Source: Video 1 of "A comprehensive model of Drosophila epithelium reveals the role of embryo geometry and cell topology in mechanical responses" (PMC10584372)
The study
The authors build a soft, bendable polymer (PDMS) cantilever at the tip of a glass pipette and use it to apply force to the cell layer of living early Drosophila embryos, measuring applied force and tissue displacement together and comparing them with a computer model.

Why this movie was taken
It is an example of the basic pulling experiment, in an embryo at cellularization, when the forming cells are still open on their basal side. The embryo is slit ventrally and the cantilever is passed through its interior into one cell on the dorsal side. A piezo moves the cantilever base parallel to the cell layer at 0.5 µm/s for about 60 s, holds it for about 60 s, then the cantilever is quickly withdrawn. Magenta: CellMask Deep Red membrane dye, marking cell outlines. Green: BODIPY dye in the cantilever. Single-view confocal movie of a membrane-Cherry line; no drug treatment is described. No scale bar or clock is printed; frame interval is not stated.

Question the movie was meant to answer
How do the cell layer and the cantilever behave during such a manipulation?

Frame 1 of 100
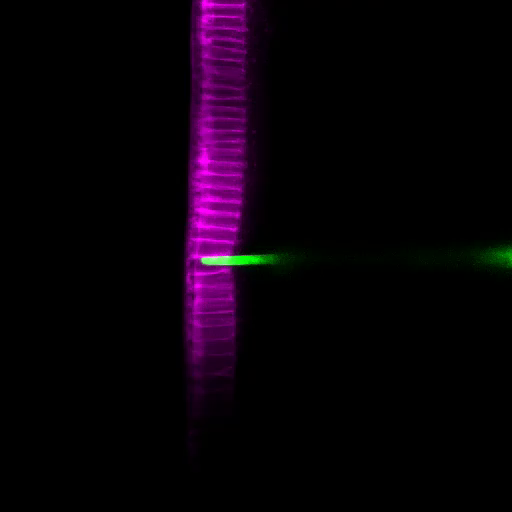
The dorsal cell layer of a cellularizing Drosophila embryo is nearly at rest here, with the cantilever already inside one forming cell. At this stage the embryo is a syncytium partitioning itself: membrane furrows grow inward between the cortical nuclei, drawing on membrane folded at the apical surface and on new membrane delivered by exocytosis. Actomyosin at the furrow tips surrounds each cell's basal opening to the yolk, and that opening admits the probe without piercing a basal membrane.

CellMask shows the furrows as regularly spaced, nearly parallel lateral membranes ending along a common basal front. The stronger apical signal probably reflects folded surface membrane. The cantilever tip reaches close to the apical end, so it should push on much of a lateral wall. Its tip and the visible part near its base are almost in line, implying little bending and little force; the middle is merely out of focus. Neighbouring furrows tilt slightly and the basal front steps outward near the probe, perhaps from insertion or a small preload, or from the layer's own curvature.

The pull along the layer will test how far neighbouring cells share the load, and whether the tissue springs back like an elastic sheet or relaxes and flows, as membranes and actomyosin remodel.

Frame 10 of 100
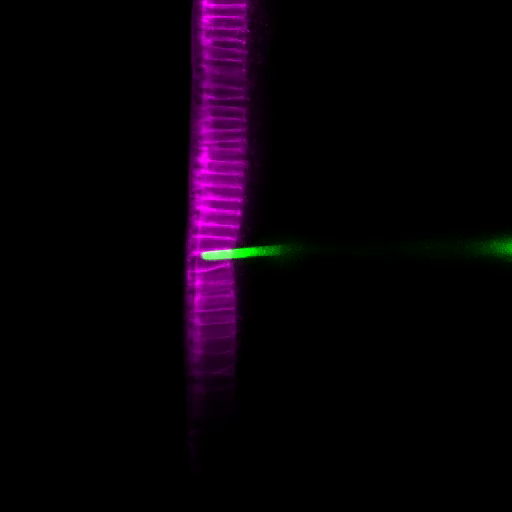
The cell layer begins to take up load and passes it to cells on both sides of the probe. After a nearly still start, the cantilever base moves roughly twice as far as its tip. The probe therefore tilts and bends, which shows the tissue resisting.

The furrow just ahead shifts almost as far as the tip, and the furrows beyond it shift progressively less, fading over about half a dozen cells. Cells behind follow too, so the layer is being pulled as well as pushed. The continuous apical cortex and the actomyosin network linking furrow tips probably carry that tension, though dragged cytoplasm could contribute.

The trailing furrow tilts further, its basal end leading. The probe's rotation imposes some of this shear, but a stiffer apical cortex or friction against the eggshell's vitelline membrane may also hold the apical end back. No furrow visibly breaks. Elastic and viscous resistance look alike during loading; the hold and release should help separate them.

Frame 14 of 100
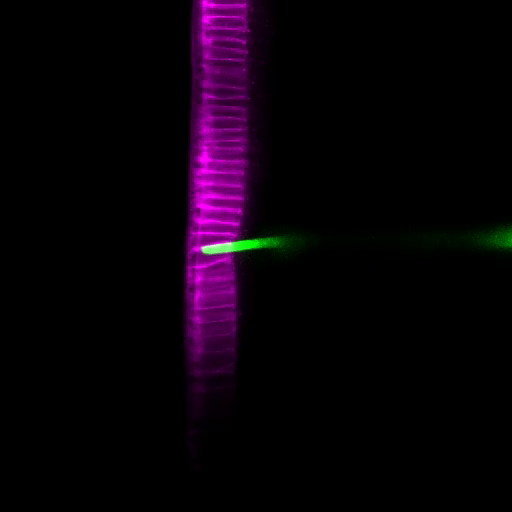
The layer is still loading, and it deforms steadily without yielding abruptly. The cantilever base keeps moving farther than the tip, so the probe tilts more and the resisting force is probably still rising.

Just ahead, the nearest furrow travels most of the tip's distance and the next roughly half. The cells between them are therefore squeezed along the layer, while distant furrows barely move. Behind, several cells follow by smaller amounts. That decay on both sides fits a connected sheet, although flow of the cytoplasm shared through the open basal ends could also spread motion.

The trailing furrow now bends more clearly: its basal part swings forward, while its apical end lags. The probe's rotation drags the basal region farther, and the apical cortex, perhaps restrained by the vitelline membrane, probably resists. The furrow stays continuous, so these membranes accommodate shear without visible tearing. Loading alone still cannot separate stored elastic strain from viscous drag.

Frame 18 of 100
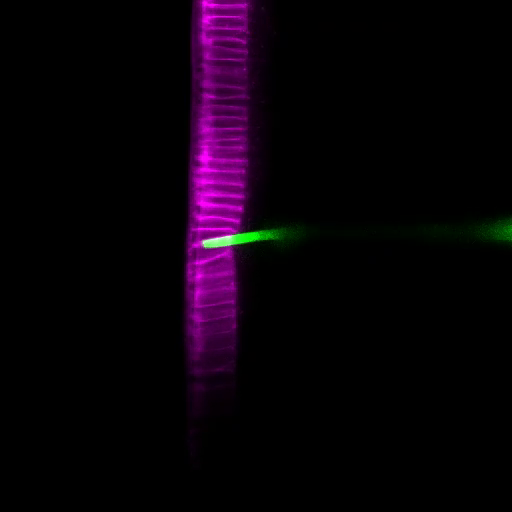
The layer keeps absorbing the imposed displacement, with strain concentrated in the few cells nearest the probe. The cantilever base still outruns the tip, which advances about three-quarters as far, so bending and resisting force are still rising, though modestly over this interval. Neither the tip nor the furrows jump suddenly, arguing against an abrupt loss of attachment or visible rupture.

The furrow immediately ahead travels with the tip and the next about two-thirds as far, while those beyond shift progressively less, so compression is now building farther along the layer. Behind, several cells follow through smaller shifts, consistent with continued mechanical coupling.

The trailing furrow's basal end moves only about a quarter farther than its apical end, so the apical end does advance. The apical side is therefore not rigidly fixed: the cortex probably deforms or slides against resistance. Its lag could reflect cortical stiffness or vitelline friction, but the tilted probe also drives the basal side farther, so this asymmetry alone cannot rank the stiffness of the two surfaces.

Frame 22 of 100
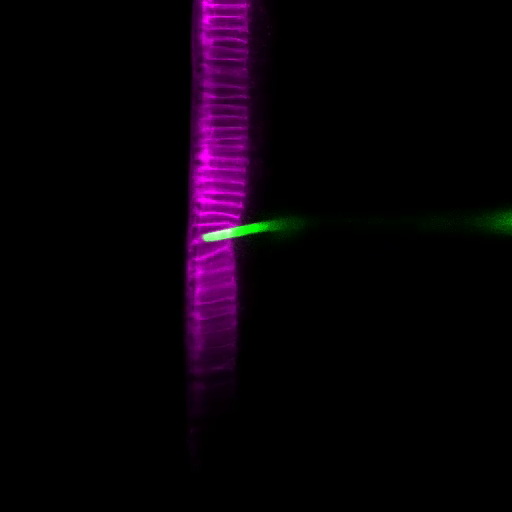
The layer is still being loaded and has not let go. The cantilever tip advances steadily, covering about 70% of the base's travel, so the probe bends further and the force keeps rising. There is no sign yet of a sudden change in resistance; the out-of-focus base makes small differences in this share uncertain.

The nearest leading furrow follows the tip closely, and movement falls by half within about five or six cells, so most of the strain stays local. The gap between probe and leading furrow closes mainly basally, where the probe tilts into the furrow's end, while the apical side remains more open. Basal actomyosin there is probably taking much of the push.

Behind, the furrow's basal end still outpaces its apical end, and the membrane stays continuous. Cells farther back creep forward slightly, consistent with tension transmitted through the connected cortex, although shared cytoplasm could also drag them.

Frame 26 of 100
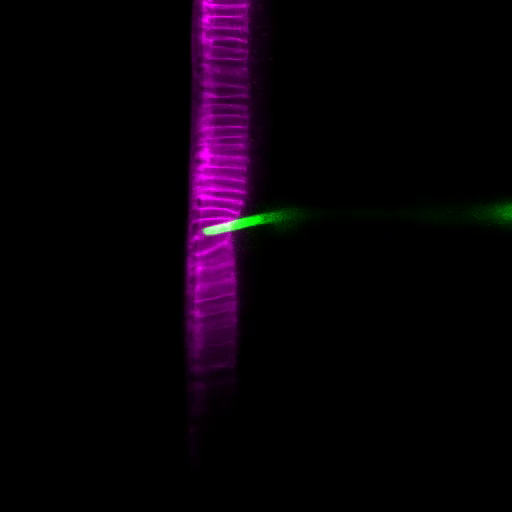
The layer is still loading and has not yielded. The cantilever tip covers about two-thirds to three-quarters of the base's travel, much as before, so bending and resisting force keep rising steadily.

The nearest leading furrows keep pace with the tip. Those a few cells ahead move roughly half as far, and the distant ones barely creep, so intervening cells are squeezed further along the layer. Behind, several cells follow by decreasing amounts, extending the strain on that side.

The trailing furrow now advances almost as a unit, its apical end nearly matching its basal end, so its tilt is kept rather than clearly increased. The apical cortex is probably being drawn along once enough tension has built up, or sliding more readily beneath the vitelline membrane; the small displacement leaves this tentative. The furrow remains continuous, with no visible tear or sudden recoil.

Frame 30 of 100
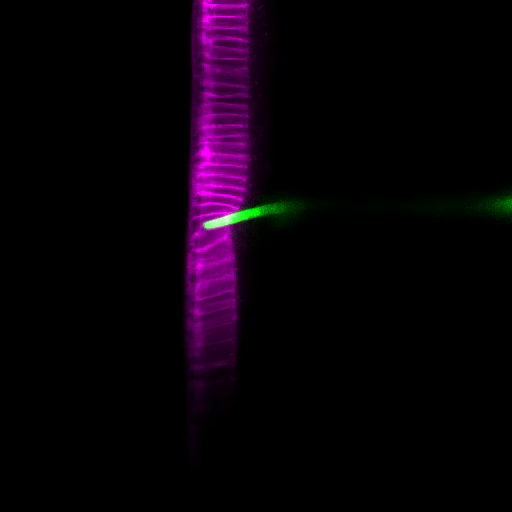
The layer is still being loaded, and the probed cell is now being stretched on the side the probe leaves behind. The furrow pressed against the front of the cantilever moves with the tip, but the trailing furrow covers only about two-thirds of that distance, so the cell between them widens. The trailing furrow's tilt changes little. Ahead, movement drops to roughly half the tip's by about the sixth cell and then fades; behind, successive furrows also follow by decreasing amounts. Both flanks are therefore still deforming, as expected if cortex and furrow-tip actomyosin pass load from cell to cell, perhaps helped by dragged cytoplasm.

The trailing furrow's apical end again keeps up with its basal end, strengthening the view that the apical surface can be drawn along rather than remaining pinned to the vitelline membrane.

The base still outpaces the tip, though only modestly over this short interval, so force is probably rising slowly. Gradual relaxation could contribute, but there is no abrupt slip or visible tear.

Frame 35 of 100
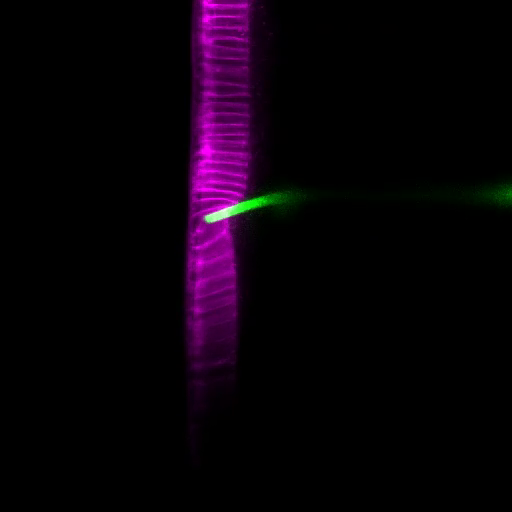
The layer is still under load, and its resistance keeps growing gradually. The cantilever tip advances about two-thirds to 70% as far as the base, so the probe tilts and bends further, with no slip or sudden drop in deflection.

Ahead, the nearest furrows follow most of the tip's motion, and movement falls to about half by the sixth cell and a third by the eighth or ninth, then fades. Motion is thus shared over more cells than the narrowing next to the probe alone suggests. The furrows beside it bow where the probe presses on their basal ends, suggesting that the lateral membranes and furrow-tip actomyosin bend rather than break.

Behind, the trailing furrow lags the tip further, most clearly at its apical end, so the probed cell keeps widening on that side and shear builds again. The apical cortex probably yields but still drags, through its own stiffness or vitelline friction. Smaller shifts in the cells farther back show that the pull is still transmitted.

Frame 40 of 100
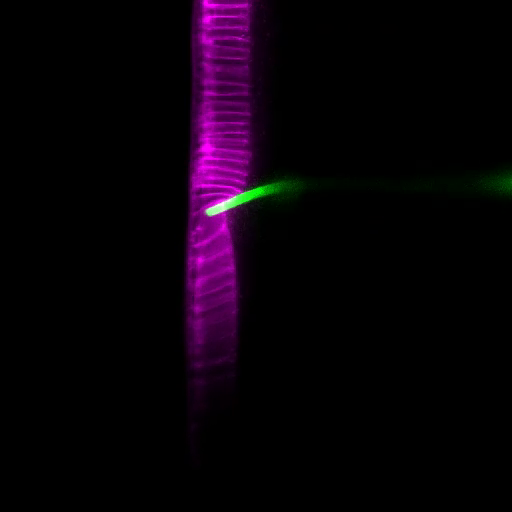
The layer is resisting somewhat more strongly over this interval. The cantilever tip advances about 60% as far as the base, slightly less than before, so the probe bends further and the force is probably rising a little faster, though the blurred base keeps the ratio approximate.

Ahead, the nearest furrows stay crowded against the probe and curve along its tilted shaft, and membrane begins to brighten where it is bunched against the shaft. Movement drops to half the tip's about six cells away and to about a third by the eighth, and distant furrows are almost still. With the nearest cells already narrow, further compression may meet more resistance from lateral membranes, basal actomyosin and confined cytoplasm.

Behind, the trailing furrow's deeper part follows the probe better than its apical end, so the probed cell shears and widens further apically. Cells farther back still creep forward. The furrows remain continuous, and the tip neither slips nor recoils, so load transmission persists, but loading still cannot separate elastic from viscous resistance.

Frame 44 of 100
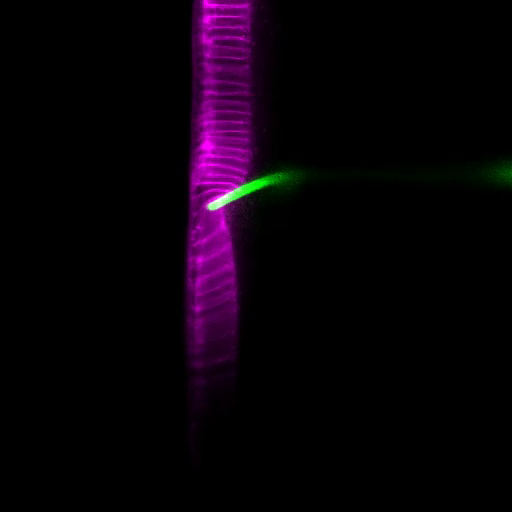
The layer is still loading and still resisting. The cantilever tip again advances about 60% as far as the base, so the probe tilts and bends further and the force is still climbing at a similar pace.

Ahead, the nearest furrows stay crowded and arched against the shaft, and their membrane gathers ever more brightly around the probe. The apical cortex several cells away moves nearly half as far as the tip. Furrows about ten cells away, which scarcely responded early in the pull, now advance roughly a quarter as far as the tip. The deformation is therefore spreading outward as loading goes on, as expected if each cell passes force to the next against viscous or frictional drag.

Behind, the trailing furrow's deeper part again advances more than its apical end, maintaining the shear, and cells farther back creep forward. The basal front there slopes toward the probe, making the layer thinnest beside it. Stretching may shorten these cells, although part of this step was present at the start. The tip also draws back slightly from the apical surface as the probe rotates, but it does not slip free, and no furrow visibly tears.

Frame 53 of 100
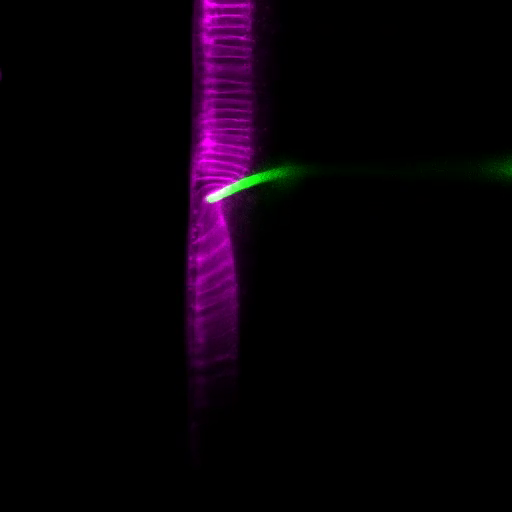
Loading ends early in this interval, and the layer creeps under a held load. The cantilever base stops within the first few frames, but the tip keeps edging forward ever more slowly. Over the whole interval the tip gains nearly twice as much ground as the base, reversing the earlier pattern, so the probe straightens and its bending, and with it the resisting force, falls by roughly a sixth from its peak.

This is the first direct sign that part of the resistance is time-dependent. The furrow pressed against the probe follows most of the tip's motion, the apical cortex several cells ahead moves somewhat less than half as far, and distant furrows shift only slightly. Behind, the trailing furrow and the thinned basal front follow forward. Actomyosin turnover, slow cytoplasmic flow or sliding against the vitelline membrane could all allow this creep. Membrane keeps gathering around the probe tip and at the trailing furrow's basal end.

The probe remains clearly bent, so substantial force persists. The furrows stay continuous and the creep is gradual, making slow relaxation more likely than rupture, although slight slip within the probed cell cannot be excluded.

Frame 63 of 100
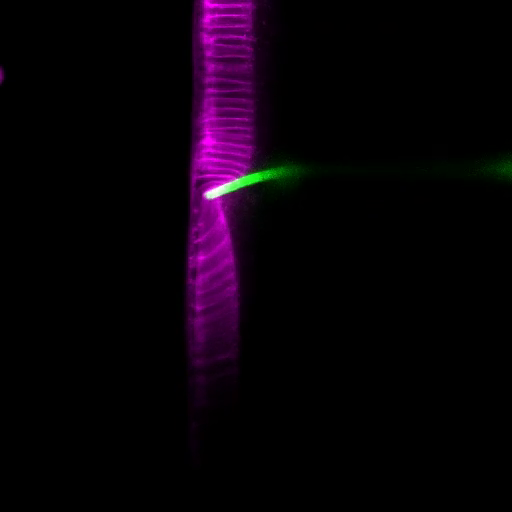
The layer keeps relaxing under the hold. The cantilever base is now essentially still, yet the tip continues to inch forward, so the probe straightens slightly and its force on the tissue falls. Because the motor is no longer driving this movement, it strengthens the case for viscous or remodelling resistance. The tip's advance is smooth and may be slowing late in the interval, as expected if part of the load dissipates.

The furrows pressed against the probe move forward with it, the apical cortex a few cells ahead follows by roughly half as much, and distant furrows barely move. The trailing furrows also creep slightly, so the surrounding tissue shares the motion, arguing against slip in the probed cell alone. Cytoplasmic flow, cortical turnover and sliding beneath the vitelline membrane remain candidates; membrane labelling cannot separate them.

The clear remaining bend shows that much of the load persists. Whether it is stored elastically or merely relaxing slowly should become clearer later in the hold and upon release.

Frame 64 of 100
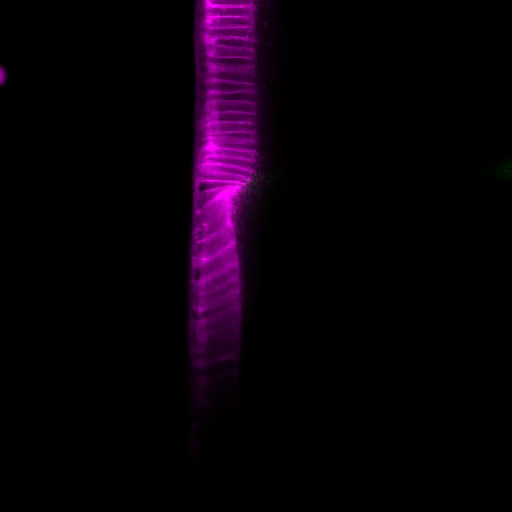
Withdrawal of the cantilever abruptly unloads the layer, and part of the deformation springs back at once. Within one frame, the furrows on both sides of the probe recoil toward their starting positions, and the recoil fades with distance. The nearest furrows give back only about a sixth of their displacement, and the apical ends beside the probed cell barely move. The rapid part shows that some of the held load was stored elastically, probably in cortical cytoskeleton and bent lateral membranes. Actomyosin need not dominate: in another study of this stage, inhibiting Rho kinase left tissue elasticity unchanged, whereas microtubules mattered (PMC6509404).

Recovery is clearly incomplete. The furrows behind remain tilted, the layer beside the probed cell is still thin, and the basal front keeps its step. This may be slower viscoelastic recovery, or lasting strain left by the creep during the hold.

The furrows flanking the vacated space now converge on a bright basal knot of membrane. Much of this membrane was already bunched around the probe during the hold; the retreating probe probably dragged it basally, so not all of this shape change is recoil, and local damage cannot be excluded. Neighbouring furrows stay continuous, with no spreading tear. The whole specimen also shifts slightly basally, which is not a tissue response.

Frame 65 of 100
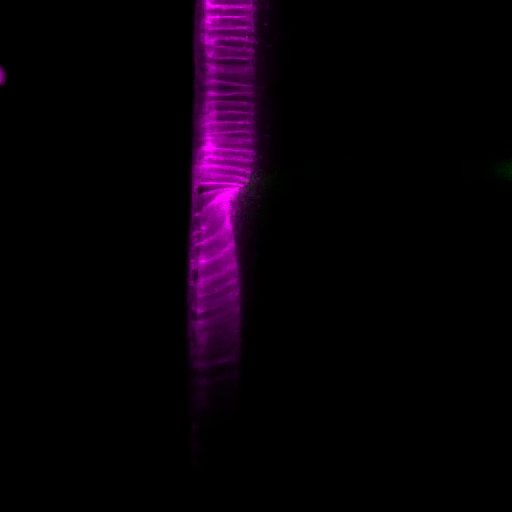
The unloaded layer keeps recoiling, but far more slowly than in the previous interval. Without the cantilever driving it, the tissue's own stored tension is probably still pulling against viscous resistance from cytoplasm, membrane and vitelline contact.

The furrow just ahead of the vacated cell, the nearby apical pocket and the basal membrane knot all return a little farther. Movement fades within a few cells ahead, so the crowded cells there begin to spread out. The nearest cells behind move back slightly too, which suggests that both flanks share the recovery. A fast step followed by this slower one fits a viscoelastic layer, although one frame gives little information on the time course.

The knot, trailing furrow tilt and basal step all persist, with no tear spreading into neighbouring furrows. The knot may be holding the probed cell's walls pinched together basally, whether from dragged membrane, local damage or contraction; the dye cannot tell these apart.

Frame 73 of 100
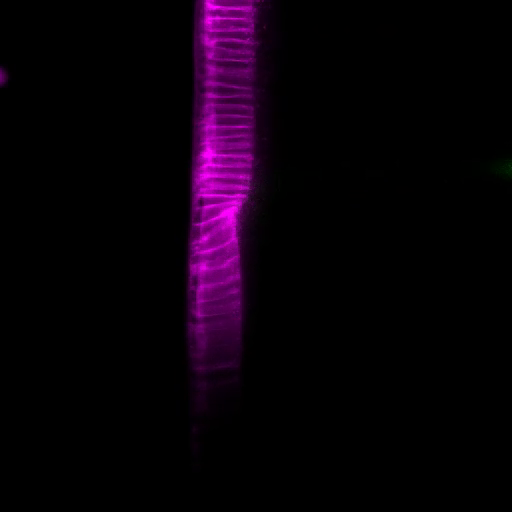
The unloaded layer recovers slowly, and the basal side returns fastest. The trailing furrow's basal end travels nearly twice as far back as its apical end. The basal membrane knot moves somewhat farther than the furrows just ahead of it, the apical surface there returns about two-thirds as far as those furrows, and furrows about ten cells away about a fifth to a quarter as far. The motion is smooth and slows, its rate falling by nearly half within the interval, as expected if remaining elastic tension in cortex and furrow-tip actomyosin works against viscous drag.

The shear imposed by the tilted probe is therefore relaxing: furrows behind become less steeply tilted, those ahead straighten and spread, and the thinned layer behind the knot thickens as the basal step softens. Much of the shape change left after withdrawal was thus delayed recovery, not permanent strain.

The furrows converging on the knot are now easier to separate, which weakens my suggestion that it firmly pins the walls together. The knot and some tilt remain, so dragged membrane or local damage is still possible, but no tear spreads. Membrane dye cannot show whether myosin contraction assists the return.

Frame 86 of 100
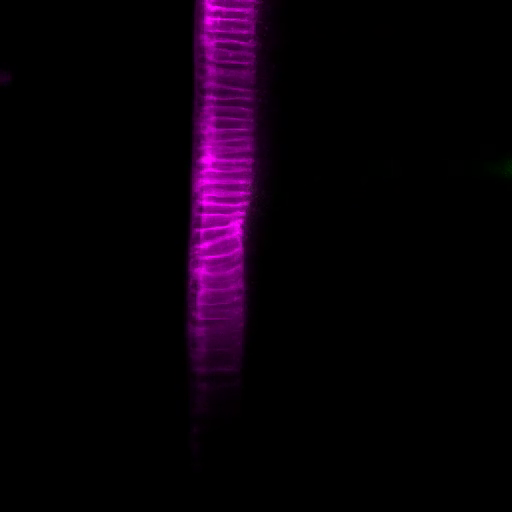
The unloaded layer is still recovering but slowing down, as expected if little stored tension remains to work against viscous drag. The basal membrane knot still returns farthest, and it covers about twice the distance in the first half of the interval as in the second. The furrow just ahead moves roughly two-thirds as far and the apical pocket about half as far, while distant furrows creep only slightly, so basal shear continues to relax relative to the apical side.

Behind the knot, the thinned cells lengthen again along their apical-basal axis and the basal step nearly smooths out. Crowded furrows ahead spread, and those behind lose tilt.

The knot shrinks and the furrows meeting there separate further, weakening the case for firm pinching or lasting damage. Some tilt and basal step remain, but both were partly present at the start, so they need not be permanent strain. Furrow growth or myosin contraction could also help re-lengthen the cells; the membrane dye cannot exclude either.

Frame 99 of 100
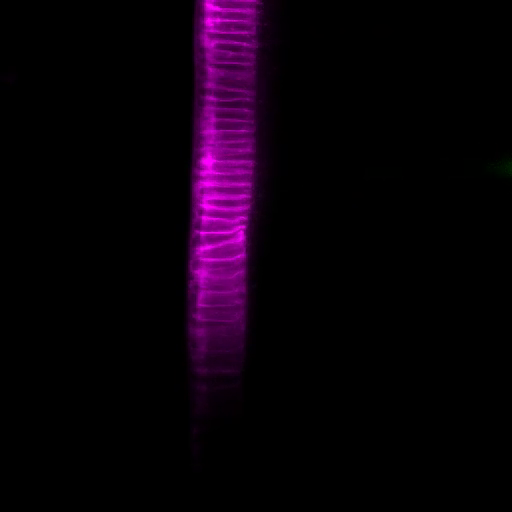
The unloaded layer keeps creeping back, slowly and without any new jump, so a small residual tension is probably still relaxing against viscous drag. The basal knot again returns farthest. The furrow just ahead moves a little less, the apical pocket roughly half as far or less, and distant furrows hardly at all, so basal shear is still relaxing relative to the apical side.

The furrows flanking the probed region straighten, the layer behind thickens slightly and the basal step softens further. The knot now resolves mostly into distinct furrow ends, which fits dragged or gathered membrane spreading out. Two neighbouring furrows still converge there, however, leaving a cell that looks narrow basally. This may be unfinished recovery, residual remodelling or mild local damage.

The furrow array around it remains continuous. The layer therefore behaves as a viscoelastic sheet, with a fast elastic recoil and a long delayed recovery. Because motion has not clearly stopped, the remaining distortion cannot yet be called permanent.

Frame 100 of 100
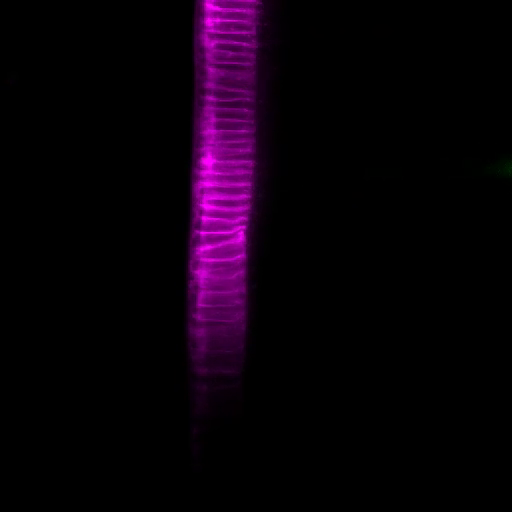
The layer does not visibly change over this single frame interval. Any remaining recovery is too slow to resolve here, so this interval cannot show whether the tissue has reached equilibrium or is still creeping. With the cantilever well clear of the tissue, the furrows hold their positions on their own, probably because little stored tension remains to work against viscous drag.

The movie ends with incomplete recovery: two furrows near the probed cell still converge basally beside a small bright membrane remnant, and slight tilt and a basal step persist. Some of the tilt and step predate the pull, while the convergence could reflect remodelling during the hold, membrane dragged by the probe, or mild local damage. Neighbouring furrows remain continuous, so no damage has visibly spread. Overall, the movie shows local load sharing, creep under hold, fast partial recoil and slow recovery, but membrane dye alone cannot assign these to cortex, lateral membranes or cytoplasm.

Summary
The cellularizing dorsal layer behaves as a connected viscoelastic sheet, in which membrane furrows and their cytoskeleton pass load between open-based cells. Times are frame numbers, because the frame interval is unknown. During loading (movement from about frame 5 to 46), the cantilever tip advances about 65% as far as its base, so the probe bends and the tissue's resistance builds without visible rupture. Cells ahead are squeezed, cells behind are stretched and sheared. By the end of the hold, motion has halved about five or six cells from the probe, but it is still about an eighth of the tip's a dozen cells ahead and a quarter some ten cells behind. During the hold (about 47-63) the tip creeps forward while the base is still, so bending falls by about a quarter, though most of it remains. Withdrawal at frame 64 gives a fast recoil of only about a sixth near the probe, then slow, decelerating recovery to frame 100. Cells several diameters ahead regain nearly their starting positions, those nearest the probe recover most of their displacement, and cells behind still keep about a quarter of theirs. The basal step ends no larger than at the start, so it is not lasting strain.

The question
The movie answers it clearly in qualitative terms. Frames 1, 22 and 44 show the cantilever bending as the base outruns the tip, while the layer deforms on both sides. Frames 47-63 show creep under a held base, frame 64 the elastic recoil, and frames 65-100 the delayed recovery. It answers only partly in quantitative terms: force needs the cantilever's stiffness and a scale, and rates need the frame interval. The hold spans 17 frames and the pull about 41, although both are described as about 60 s, so either the hold was shorter or the frames are not evenly spaced. Membrane dye cannot assign elasticity or viscosity to cortex, lateral membranes, nuclei or cytoplasm. In magnetic-bead experiments at this stage, inhibiting Rho kinase left tissue stiffness unchanged while microtubules contributed strongly (PMC6509404), so actomyosin should not be assumed to dominate.

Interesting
First, the deformation spreads with time: furrows about ten cells ahead move under a tenth as far as the tip early on (frames 1-22) but about a quarter as far late (frames 40-63). Drag against the vitelline membrane or yolk, or relaxation near the probe, could produce this. Confidence is good in the motion, low in the cause. Pulling at different speeds would separate them.

Second, the layer ends about 8% thicker far ahead and 13% thicker far behind than it began (frames 1 and 100), so furrows probably kept growing. Ahead, however, the gain came during pull and hold, so compression contributed. Confidence is moderate; tracking furrow length in unpulled embryos would test this.

Third, the basal side moves farther than the apical side during both pull and recovery (frames 44, 65-99). The apical cortex may be stiffer or held by vitelline friction, but the tilted probe also imposes shear. Removing the vitelline membrane, or weakening apical or basal cytoskeleton separately, would help.

Fourth, membrane bunches around the probe from about frame 40, is left as a bright basal knot at withdrawal, and largely disperses by frame 100. This favours gathered membrane spreading out, though repair of local damage is possible. Imaging myosin, actin and a calcium reporter could show a wound response.

